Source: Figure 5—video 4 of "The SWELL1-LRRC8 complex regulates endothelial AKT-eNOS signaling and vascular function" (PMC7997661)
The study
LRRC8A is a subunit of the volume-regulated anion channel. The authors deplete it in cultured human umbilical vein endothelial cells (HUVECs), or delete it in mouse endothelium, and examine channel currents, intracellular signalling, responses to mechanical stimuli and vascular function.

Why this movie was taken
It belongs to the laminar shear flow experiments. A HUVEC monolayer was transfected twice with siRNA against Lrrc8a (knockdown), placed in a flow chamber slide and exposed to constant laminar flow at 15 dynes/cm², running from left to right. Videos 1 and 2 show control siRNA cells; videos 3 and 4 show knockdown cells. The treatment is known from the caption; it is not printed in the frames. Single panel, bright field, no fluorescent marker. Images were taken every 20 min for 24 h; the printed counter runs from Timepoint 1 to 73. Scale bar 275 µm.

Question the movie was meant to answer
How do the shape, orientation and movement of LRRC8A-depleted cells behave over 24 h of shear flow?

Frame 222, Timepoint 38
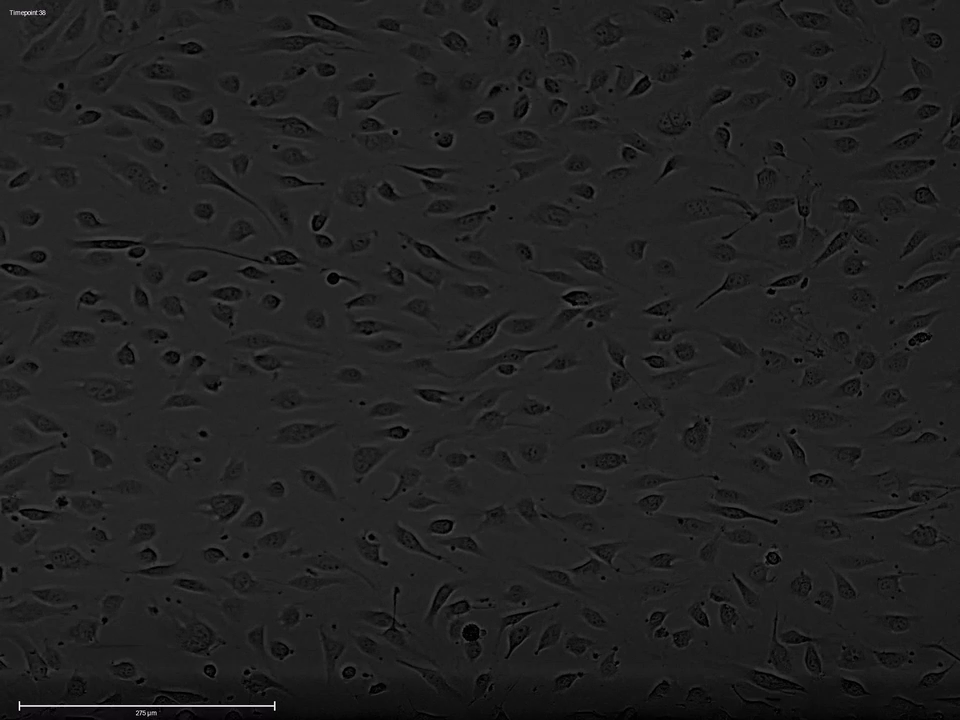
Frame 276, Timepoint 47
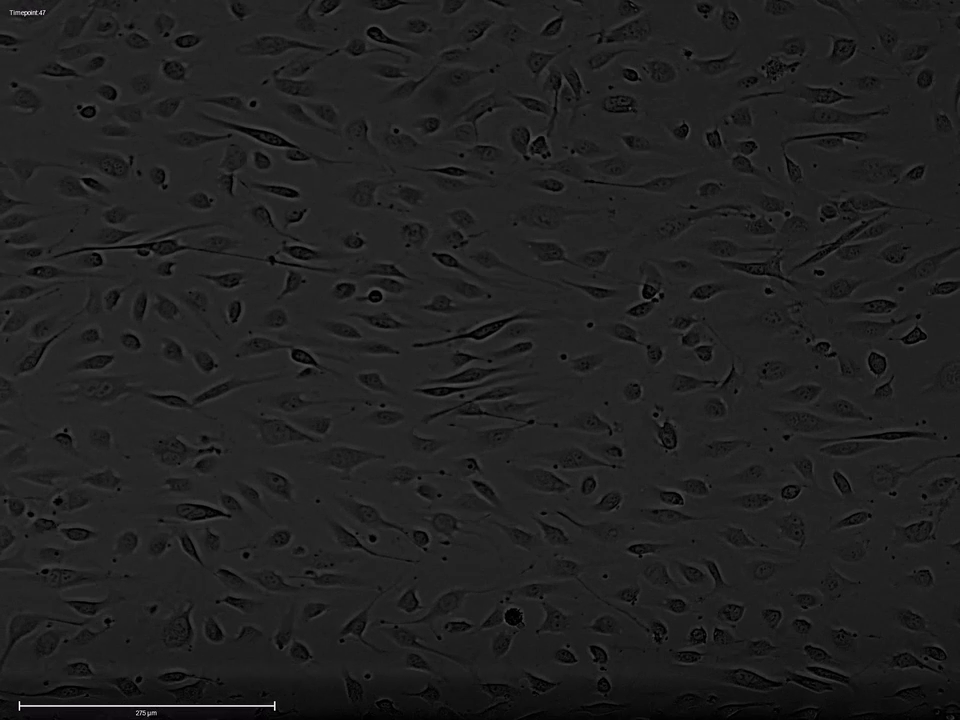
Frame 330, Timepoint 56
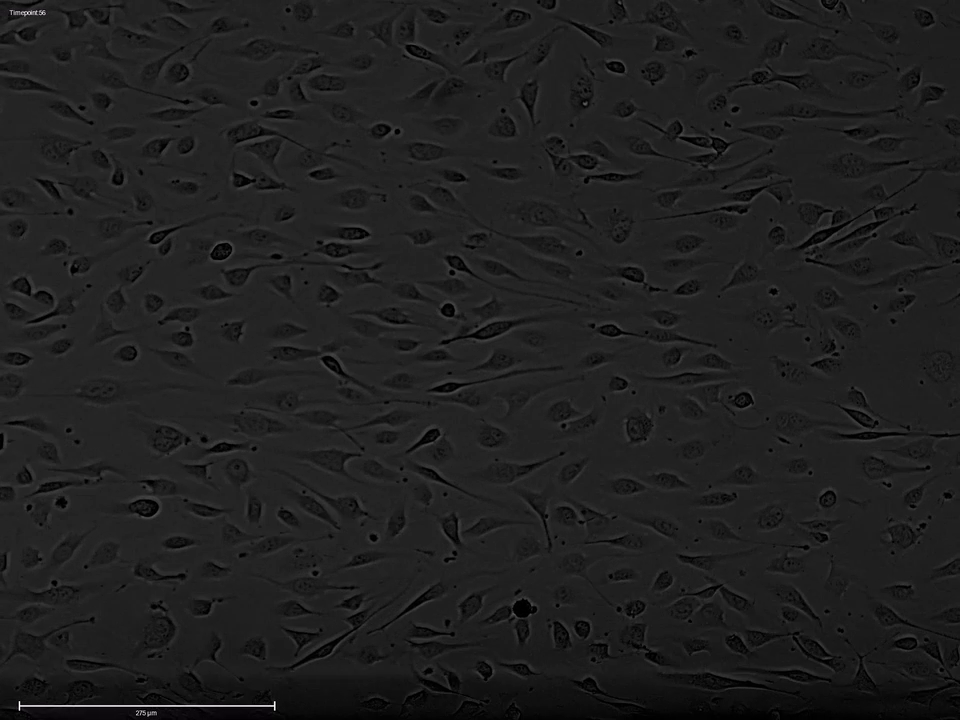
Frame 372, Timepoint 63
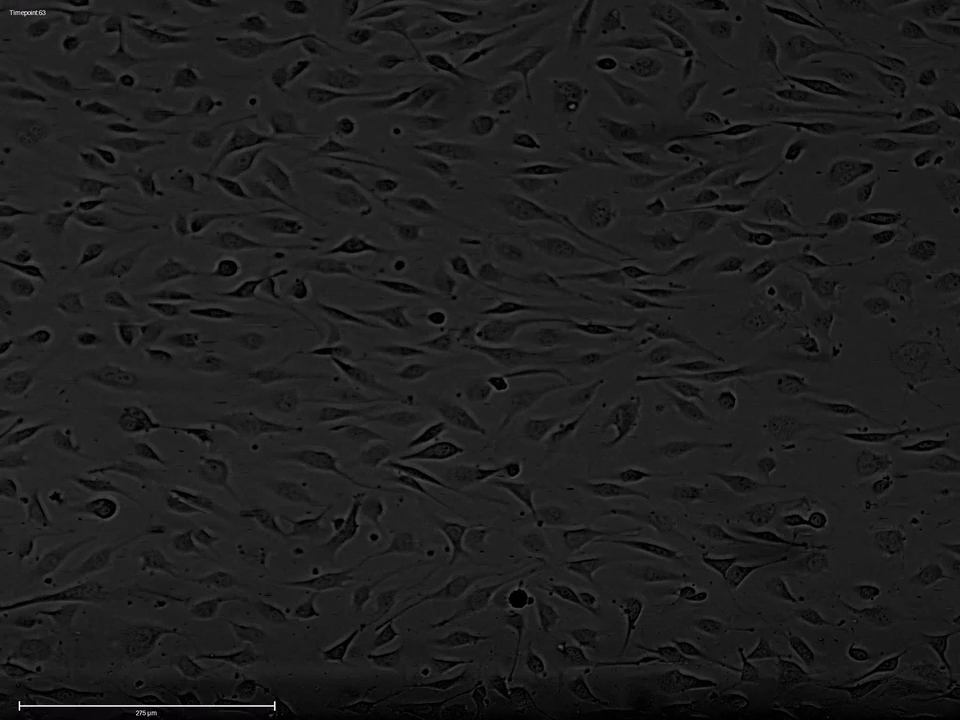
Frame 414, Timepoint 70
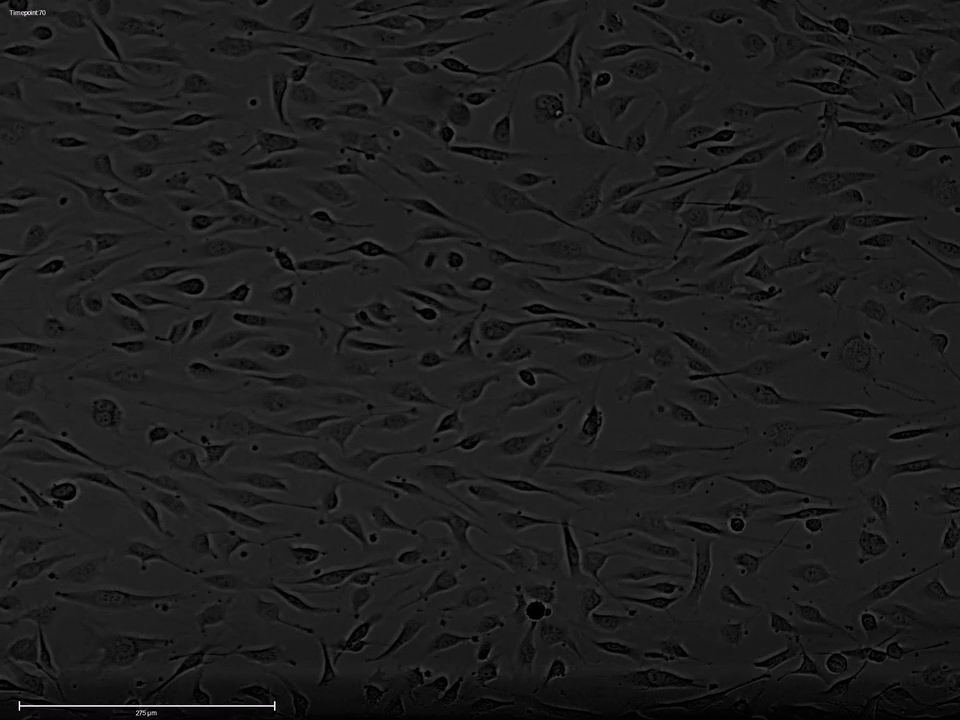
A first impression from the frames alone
Cells speed up while net layer transport stays small, unlike the shared upstream drift of controls. Measured in the notes: cell speed rises from about 5 µm/h in the first 6 h to 10-12 µm/h later, yet the layer nets only about 20 µm in 24 h. Controls moved together upstream by about 80-100 µm while moving more slowly. The motor for migration therefore seems intact, while agreement on direction looks poor. Inference: weaker front-rear polarity relative to flow, or weaker junctional coupling between neighbours. Sparser layers also move faster and less collectively, so density could explain it.

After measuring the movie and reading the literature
Cells without LRRC8A lose their upstream heading
In two films of vessel-lining cells depleted of the channel protein LRRC8A, the cells began to line up with the flow and crawled faster than control cells, but went upstream only about half the time early on, while control cells in two films went upstream in about 86% of moves.

What these films cannot test comes first: they carry no Golgi or junction stain, no second siRNA or rescue, and no measure of shear in each chamber. So what follows is a count of behaviour in two knockdown and two control fields, not a proven cause.

Endothelial cells under steady flow do two things: they stretch along the flow and crawl against it. From 2 to 8 h, control cells went upstream in 675 of 789 and 816 of 932 moves. Knockdown cells did so in 357 of 673 (this movie) and 320 of 628, close to a coin toss. They were not slow: 8.8-9.0 µm/h over 2-h steps, against 6.7-7.7. Over a day their layers shifted about 22-33 µm, against about 94-112 (summed). The first reader's numbers hold, with two corrections: controls also speed up, and the directional gap opens by 2-4 h, not at frame 222.

Knockdown bodies still turn along the flow, near control values to 8 h and lower afterwards. Those lying along it go upstream in only 56-61% of moves, against 83-85%, and knockdown cells reverse about twice as often.

Several measurements limit this. The loss is partial: v4 is 58% upstream at 2-4 h, its top third 67% at 2-8 h, and v3 climbs to 70% by 18-22 h while controls decline. In v4, cells beside the channel edge move downstream, so chamber position matters. Late alignment is also reduced.

Density and the wall do not explain the rest. At matched local density and outside the bottom of the field, knockdown cells are 58% and 62% upstream, controls 82% and 81%. Neighbours agree about as well in both once the shared drift is removed, so weaker coupling is not supported. Poor polarity relative to flow fits, but is inferred. Uneven shear and siRNA side effects stay open.

The paper reports slower movement against flow and draws eight knockdown tracks, all upstream. In the movies 65 of 98 and 67 of 103 long knockdown tracks end upstream, and the upstream component falls at least two-fold. Supplement 1 shows only p-eNOS.

The nearest opened precedent is ALK1 depletion: more movement in all directions without efficient upstream migration. Polarity and alignment are known to separate, and SWELL1 sets direction in confined cancer cells. New here is LRRC8A as the gene, and the mismatch with the drawn tracks. Decisive next: rescue at equal density, mid-channel, with Golgi vectors at 4 h.

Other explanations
1. Lower density (tracked cells about 360-470 per mm2 in KD, 530-625 in controls). Tested: at 450-600 per mm2 and outside the bottom 300 px, 2-24 h, upstream moves are KD v4 475/823 (58%, CI 53-63) and v3 400/642 (62%, CI 57-67), controls 674/824 (82%) and 488/606 (81%). Sparse control patches keep the bias, though the sparsest bins hold few moves. As main cause 0.1. Local density does not test junction integrity; Fig. 5 supplement 1 shows a dark area that may be a gap in the knockdown layer.
2. Weaker coupling between neighbours (the first reader's other option). Tested: with mean motion removed, direction correlation at 0-60 µm is 0.08-0.11 in controls and 0.06-0.08 in KD, with similar range. Not supported, though slightly lower at the shortest distance; 0.1.
3. Lower or uneven shear in KD chambers. For: v4 includes the channel edge; the band beside it goes downstream, and v3 shows a similar early gradient. Against: at 2-24 h outside the bottom 300 px, KD is 907/1591 (57%) and 937/1516 (62%), controls 81-82%, and bodies align early. Weaker shear giving alignment without upstream heading cannot be excluded. 0.2.
4. siRNA toxicity, off-target effect or altered cell state: one siRNA, visible debris. Not testable here. 0.15-0.2.
5. Tracking error, debris or stage drift: tested by block matching, the 3 µm/h filter and stationary dots. Under 0.05.

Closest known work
Nearest: PMC13506206 (passages opened). ALK1-depleted HUVECs under flow show more motility in all directions without efficient migration against flow, and impaired polarity. Same phenotype class; different gene, 0.6 Pa shear, swirl-like clusters; its total velocity was broadly similar between treatments, whereas KD here is faster. Left as new: LRRC8A as the depleted gene, the early timing, the density match, and the mismatch with the source's Fig. 5H.
PMC7960671 (passages opened): polarity against flow and alignment can occur independently, by Golgi position; not LRRC8A.
PMC9576788 (passages opened): SWELL1 at the rear sets migration direction in breast cancer cells, mainly confined; no flow, no endothelium.
PMC5272905 (passages opened): P2Y2 knockdown reduces HUVEC alignment, AKT/eNOS phosphorylation and wound closure under shear; not upstream heading.
Search summaries only: PMC11741317, PMC4895482, PMC3798183, PMC4798962.
PMC7997661: source, passages and figures opened.

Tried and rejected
A check returned nothing; detection was rewritten. Global phase correlation understated motion, so cells were tracked. Registering the v4 bottom edge in x failed (shift stuck at ±12 px); stationary dots were used instead. Rejected: speed-up over time as a knockdown feature, since controls speed up too; weaker local coupling; density as main cause; the v4 wall as the whole cause. Narrowed after recounting: 'at random for the first 10 h' became a 2-8 h count, because v4 is 58% at 2-4 h.

